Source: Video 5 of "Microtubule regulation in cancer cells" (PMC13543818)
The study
The author images growing microtubule ends in living cancer and epithelial cells, tracks them by computer, and compares microtubule behaviour between cell lines, in interphase and mitosis, and after genetic changes or drugs.

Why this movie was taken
It is one of several movies of dividing HBL-100 cells, a spontaneously immortalised line established from breast epithelium and reported to express the SV40 large T antigen. No drug is mentioned for it. The single grey channel should be fluorescently tagged EB1, which binds transiently to growing microtubule plus ends and appears as short bright, moving "comets"; the exact construct for this line is not stated (EB1ΔC-2xEGFP is used elsewhere in the paper). One panel, several cells in the field, 120 frames. No clock or scale bar is visible. The methods give one image every 0.5 s for 1 min (120 images), but in the passage on organoids, so this timing is not certain here.

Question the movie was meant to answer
How are growing microtubule ends arranged in the spindles of these dividing cells, and how do the spindles behave over time?

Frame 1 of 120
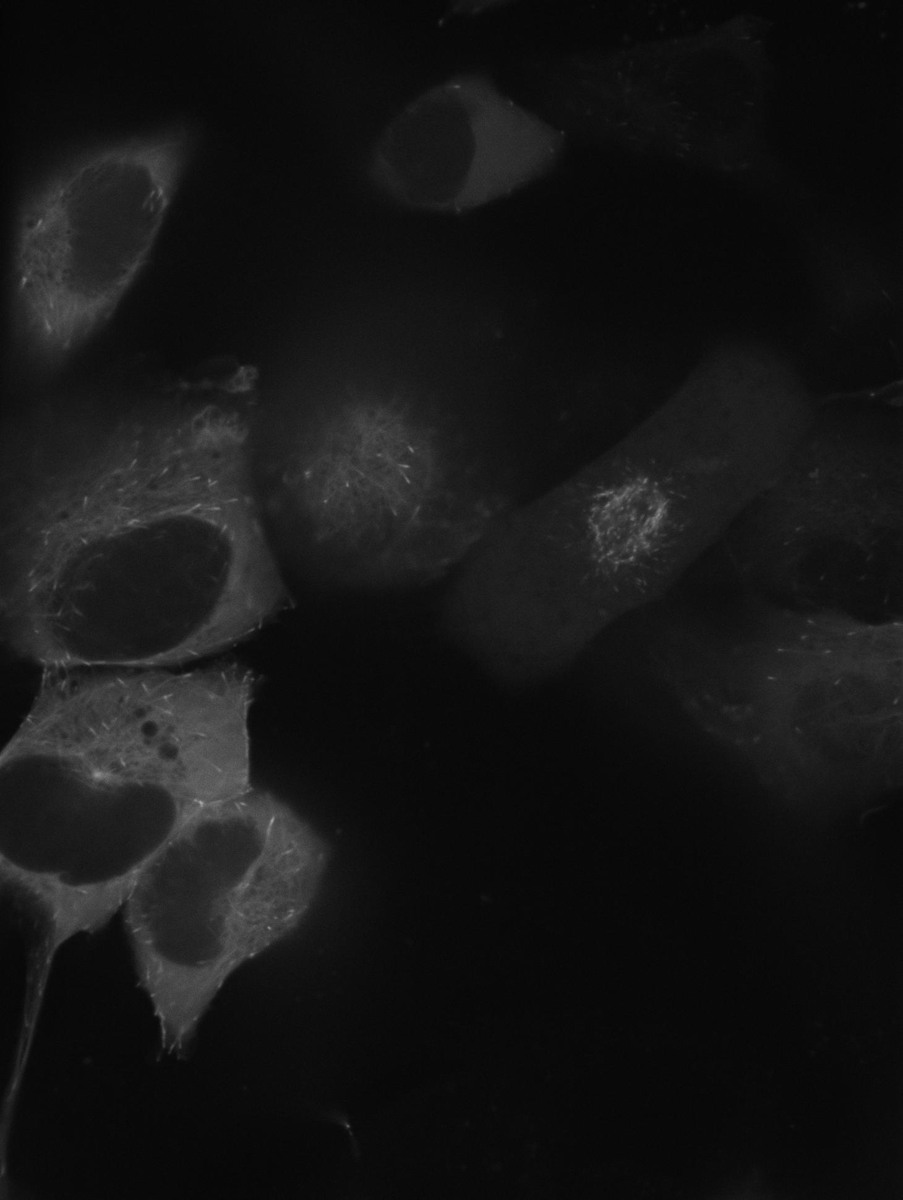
Each of these cells continually rebuilds its microtubules: tubulin adds to plus ends, which grow and then shrink abruptly, while minus ends are often anchored at centrosomes. EB1 binds the freshly added, GTP-like tubulin cap and leaves as the lattice matures, so each comet marks an end that is growing now; shrinking and paused ends go unseen. In mitosis, other work shows that cells replace the long interphase array with shorter, faster-turning-over microtubules nucleated at centrosomes, around chromatin and from existing spindle microtubules. The movie probes how this growth is organised in HBL-100 spindles.

Most cells here are in interphase, with dark nuclei that exclude EB1 and comets scattered through the cytoplasm out to the cell edges. In one, a bright focus in the nuclear indentation is probably the centrosome. The elongated cell right of centre appears mitotic: it shows no nuclear outline, and its growing ends crowd into a compact central cluster with short comets fringing it, leaving the remaining cytoplasm nearly empty. Two poles are not clear, so this may be prometaphase or a spindle seen obliquely. Its neighbour holds a looser, rounded comet array, possibly a second spindle partly out of focus, or the microtubules over an interphase nucleus.

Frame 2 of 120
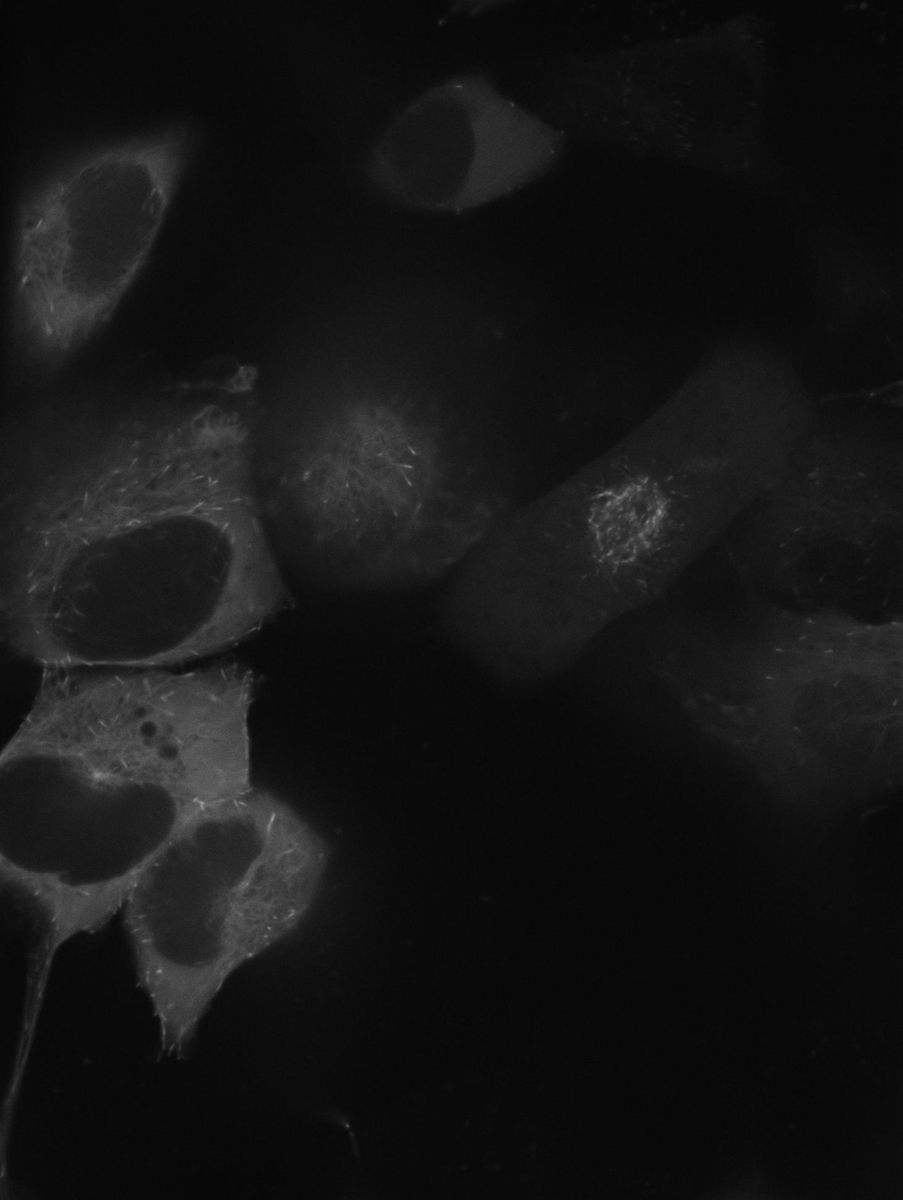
The interphase cells keep adding tubulin at many plus ends, but over this single interval growth only nudges the EB1 comets along. In the cell with the indented nucleus, several cytoplasmic comets shift slightly or change brightness, while the focus in the indentation stays put. That is what a centrosome should do: the microtubules it anchors grow outward and EB1 exchanges on their tips, but the organizing site holds its position. It supports the earlier reading without proving it. Some comets next to the nuclei and at the contact with the lower neighbour stay almost in place, either because they moved too little to resolve or because their growth is slowed against a boundary.

The mitotic cell keeps its compact cluster and short fringe, with no visible rotation, elongation or pole separation. One interval is too short to tell whether its spindle is stable or still assembling, and two poles remain unclear.

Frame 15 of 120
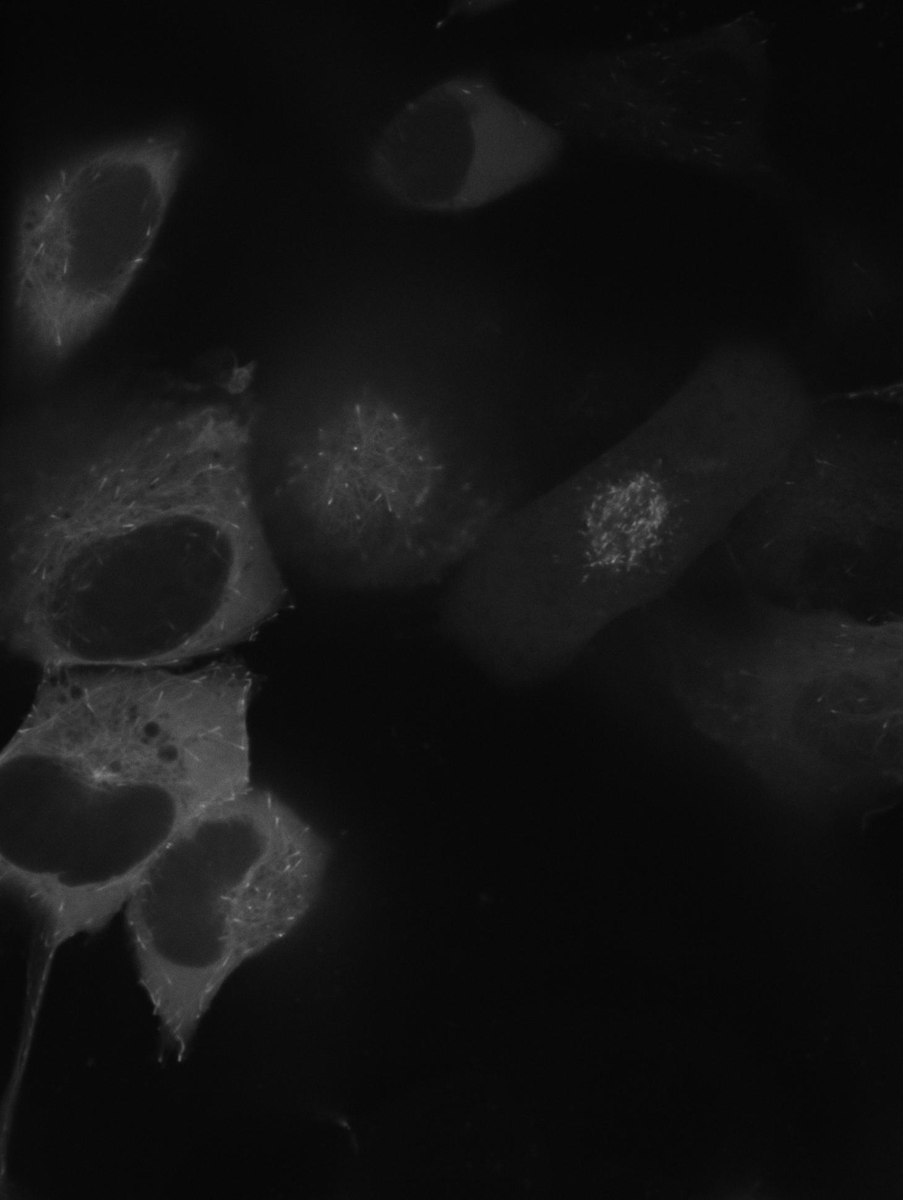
The interphase cells have turned over the microtubule ends that were growing while keeping the layout of the array. In the cell with the indented nucleus, the comets fanning through the cytoplasm now occupy different places, yet the focus in the indentation has not moved, which strengthens its reading as a centrosome. Comets also still reach the edges, including the tapering end of the lowest cell. Each comet is brief because growth ends in catastrophe or pause, or the tip leaves focus, while new ends start growing elsewhere.

The mitotic cell shows its spindle's organisation once comets are followed through these frames. Outside the compact cluster nearly all of them grow away from its two ends, in fans like those of astral microtubules, while most of those inside grow within 45° of the line joining the ends. That is the order of a bipolar spindle, so the two ends are probably its poles. The curved strands are rows of comets on neighbouring microtubules, and they break into points as those ends stop and others start. The cluster's position holds.

The rounded neighbour's comets are scattered through its array and at its rim, most moving outward, without a second pole, so its stage remains open.

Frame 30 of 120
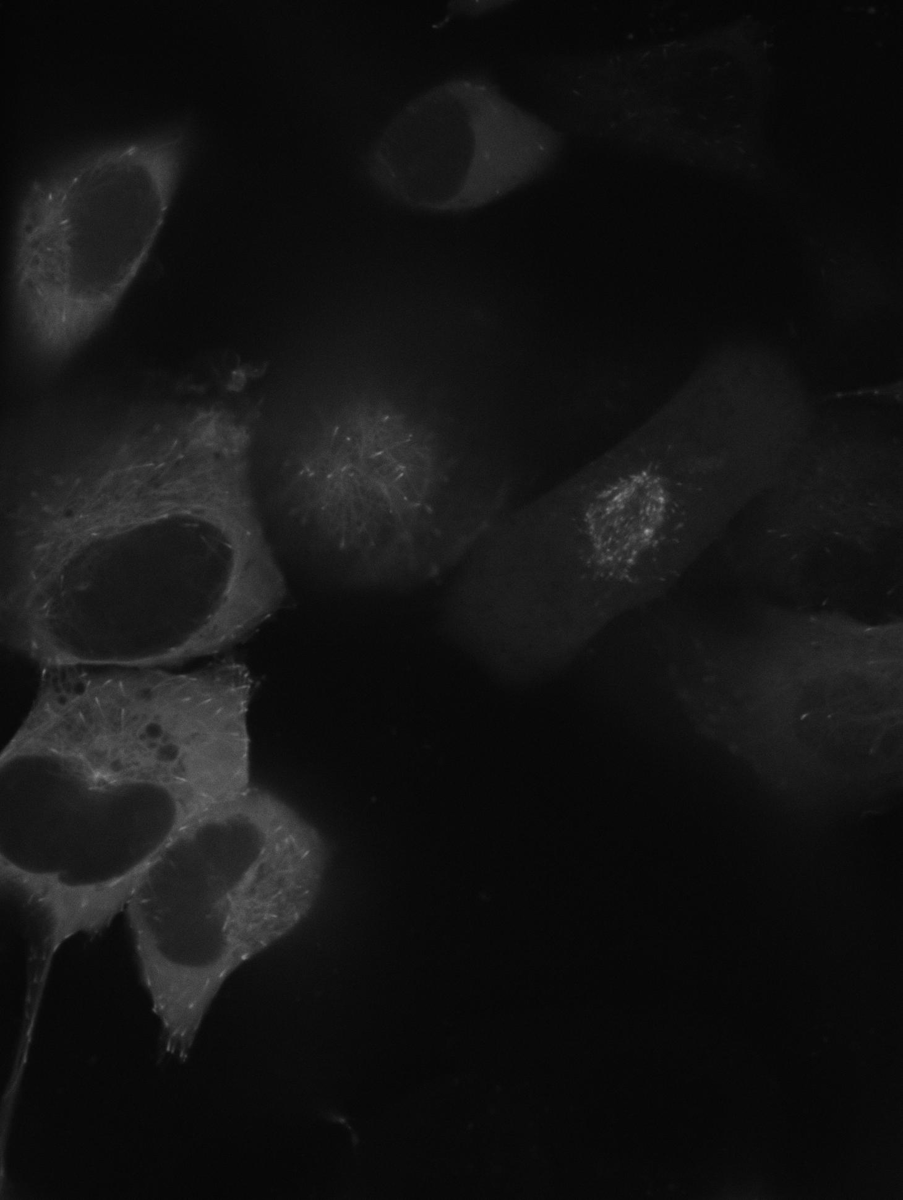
The cell with the indented nucleus keeps sending growth outward from the focus in that indentation. Comets above it lie along lines fanning from the focus, about four in five move away from it, and many now sit near the far edge and upper corner. This radial order, around a site that still has not moved, is the best evidence so far that the focus is a centrosome supplying plus ends to the cell margin.

The rounded neighbour also shows a radial pattern: its comets change position from moment to moment, yet most move away from a common central region and no dark nucleus appears. That favours an aster, perhaps a spindle pole seen end-on, over randomly oriented microtubules, though an interphase array over the nucleus remains possible.

In the mitotic cell, growing ends turn over within a spindle that has become slightly longer, by roughly 6%, without widening. Short astral comets still fan outward from both ends. Such a small change could be a little more pole separation or one pole tilting into focus. No gap opens between two halves, so there is no sign of anaphase.

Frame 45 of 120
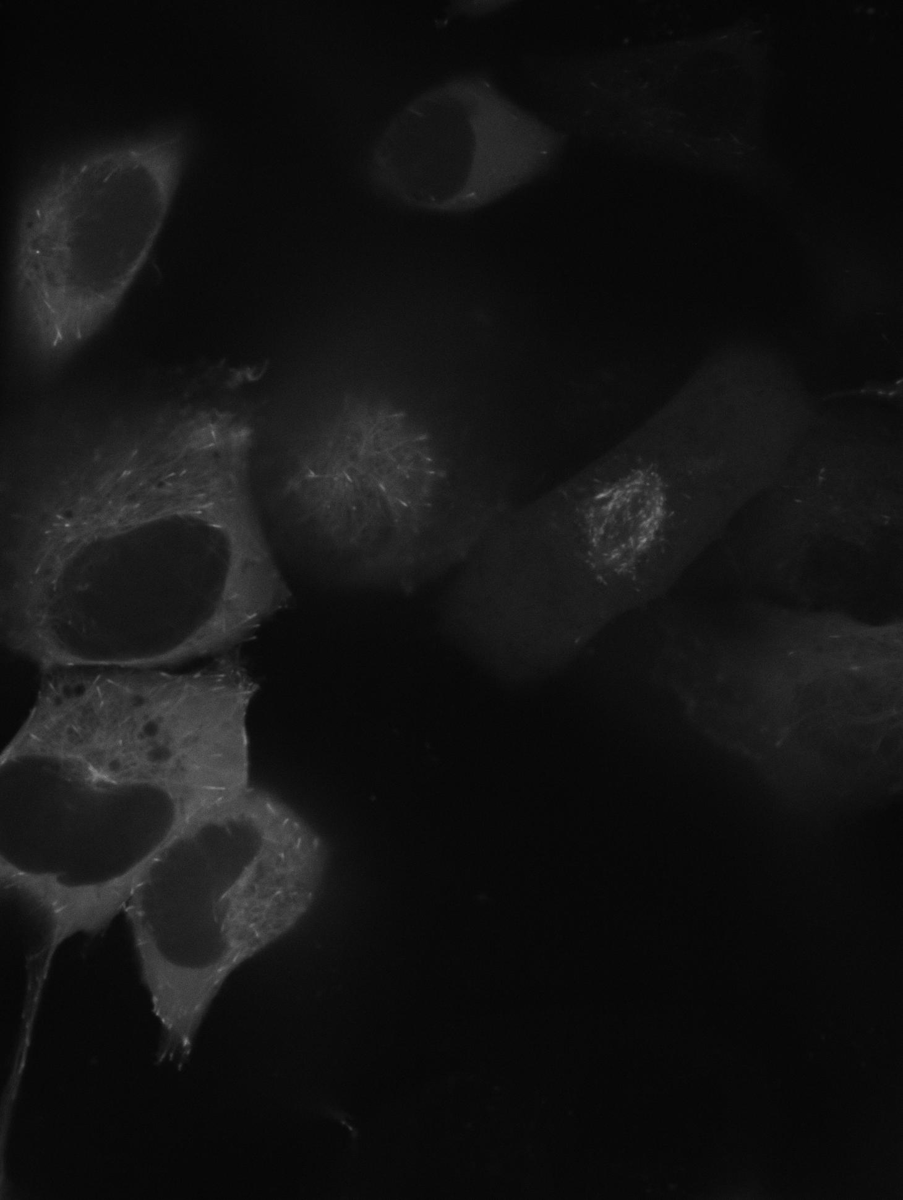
The mitotic cell keeps renewing its growing ends without lengthening or relocating its spindle. Its EB1 signal now forms curved strands along the spindle's sides, mostly parallel to the line between the poles, and the interior has dimmed relative to the rim. The strands probably arise as several ends grow along neighbouring microtubules of shared bundles. The dimmer interior fits chromosomes keeping microtubules out of the middle, or fewer ends there in focus, but without a DNA marker this is a guess. Astral comets still leave both ends, so the spindle remains bipolar with no anaphase.

The rounded neighbour still sends comets outward, with several now pointing into its side facing the mitotic cell. The aster reading holds, but a second pole is still not seen.

In the cell with the indented nucleus, the probable centrosome stays in place. Some comets meet the free edge head-on, while others travel along the edge for many frames, so ends reaching the cortex are either stopped or deflected to grow along it.

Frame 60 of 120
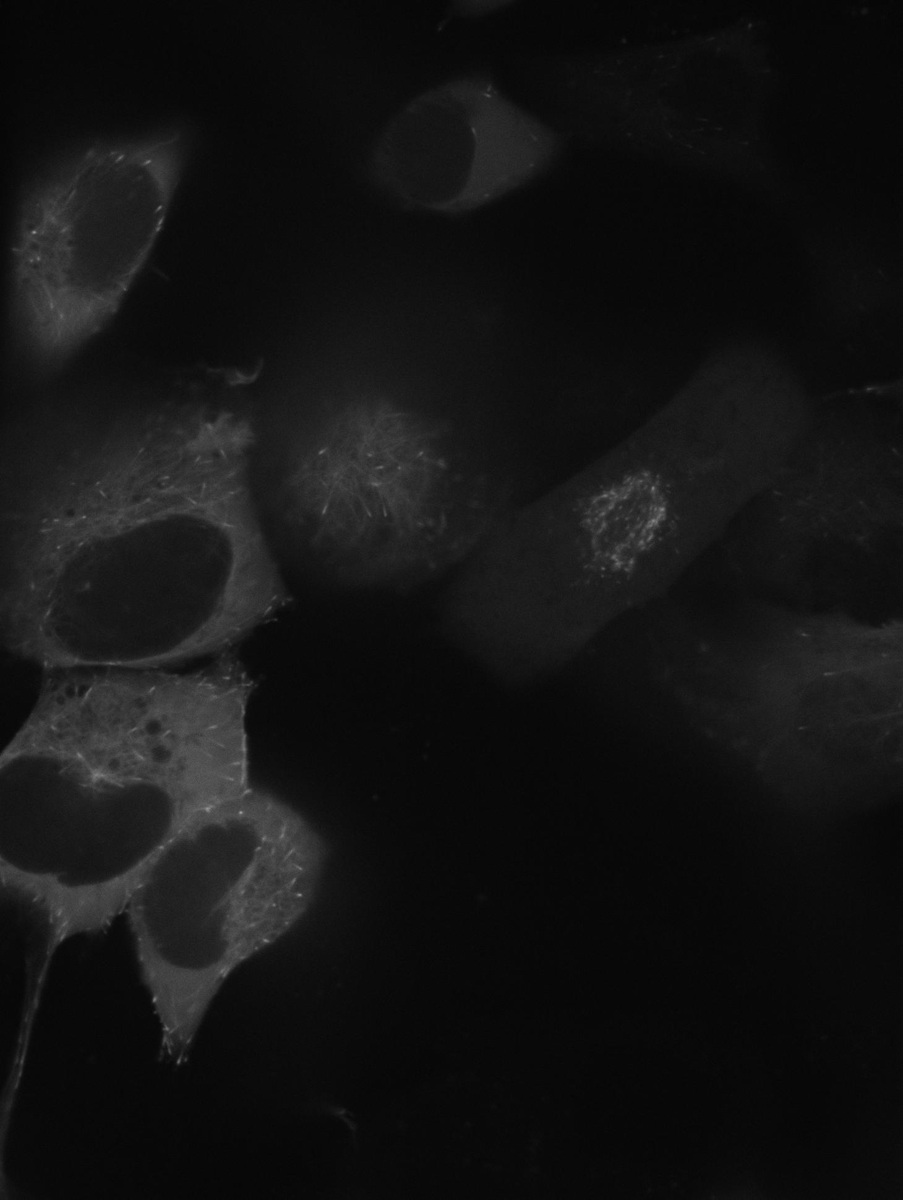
The mitotic cell keeps replacing its growing ends inside a spindle that neither lengthens nor moves appreciably. The curved EB1 strands have broken into separate points again, mostly around the cluster's rim and gaps, which supports comet turnover over mitotic progression. Comets still fan out from two opposite ends, with a bright convergence at the upper one, and most of those inside still run along the axis between them. This is a bipolar spindle before anaphase, although its chromosomes remain unidentified.

The rounded neighbour's aster is clearer: more of its comets lie on its lower side, pointing down and outward, and nearly all move away from the shared centre, so growth there is directed away from one organizing region. Whether that region is a spindle pole or an interphase centrosome remains open.

In the cell with the indented nucleus, the focus again holds still while comets around it change. Successive ends grow along the free edge, some one way and some the other, and brighten it as they pass. The cortex therefore guides ends arriving from either side, with edge-on membrane probably adding a steady background.

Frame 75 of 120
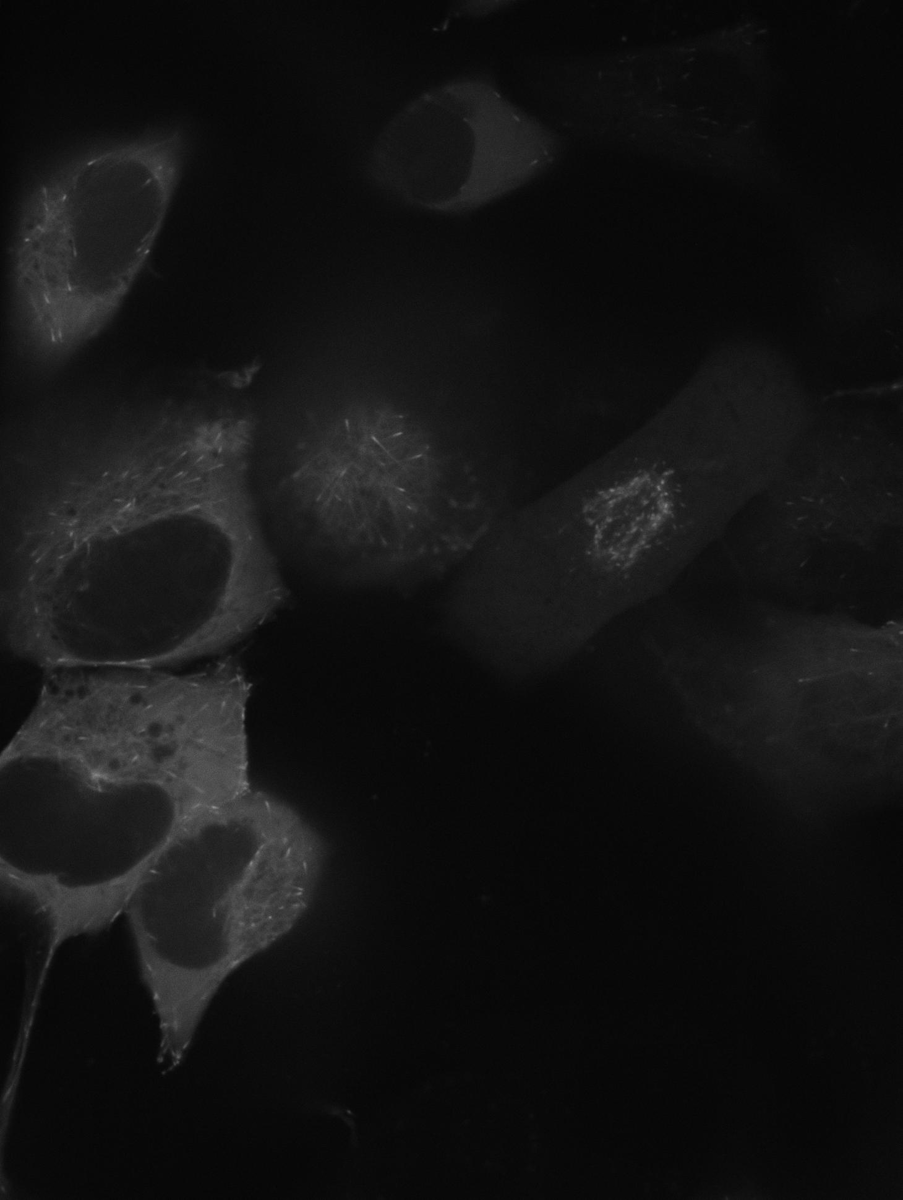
The rounded neighbour keeps seeding growth from one central region, and more ends now grow into its upper half: several long comets lie along lines fanning up and to both sides, where few were before, although the lower half still holds somewhat more. Their positions turned over repeatedly while nine in ten moved outward, so the aster reading strengthens. No second pole appears.

The mitotic spindle again alternates between strands and points, and its axis has begun to swing by a few degrees toward the cell's long axis, which it still meets obliquely. In other cells, dynein at the cortex pulls on astral microtubules to turn the spindle this way, but nothing here reports that force. Its astral comets, still leaving both ends, stay short and reach little of the cytoplasm.

In the cell with the indented nucleus, the probable centrosome stays fixed and comets keep gathering at the free edge and upper corner. Dark round bodies that exclude EB1, probably vacuoles or lipid droplets, shift only slightly among the growing microtubules.

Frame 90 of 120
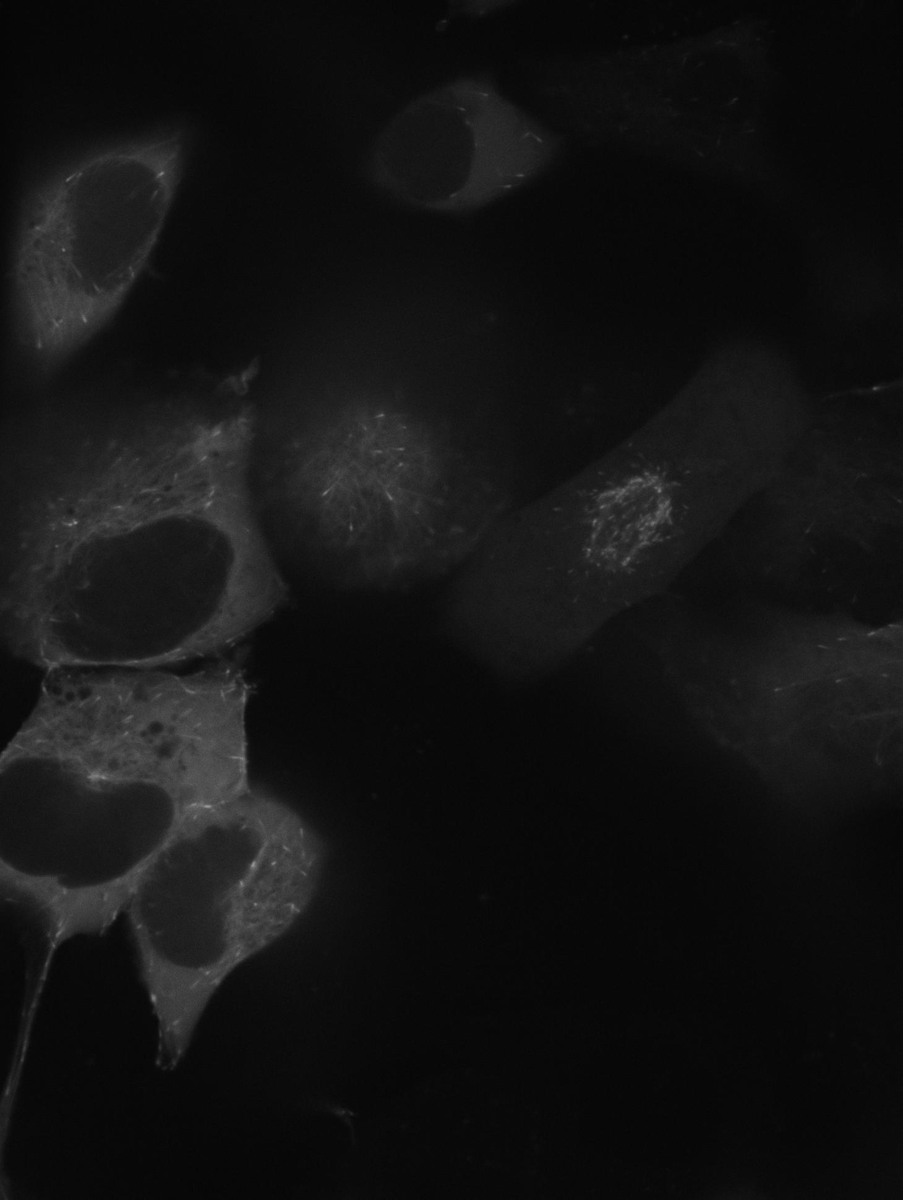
Growing ends turn over in every cell while the interphase arrays hold their layout, but the mitotic spindle shifts. Its axis has swung further toward the cell's long axis, now about 10° from its direction at frame 45, and it has lengthened slightly while keeping its width. The neighbouring interphase nucleus does not turn, so this is movement of the spindle and not of the dish. Astral forces could turn the spindle, and part of the lengthening may be a pole tilting into the focal plane. Comets still fan from both ends and no gap opens between two halves, so anaphase has not begun.

In the rounded neighbour, comets now also radiate down and to the lower left from the shared centre, so the upward growth at frame 75 was a passing fluctuation, not a lasting polarity of the aster.

The probable centrosome beside the indented nucleus remains fixed. In the lowest cell, comets follow one another along the concave nuclear edge, almost all growing away from the cell's tapered tip. A shared direction suggests a bundle of similarly oriented microtubules guided past the nucleus.

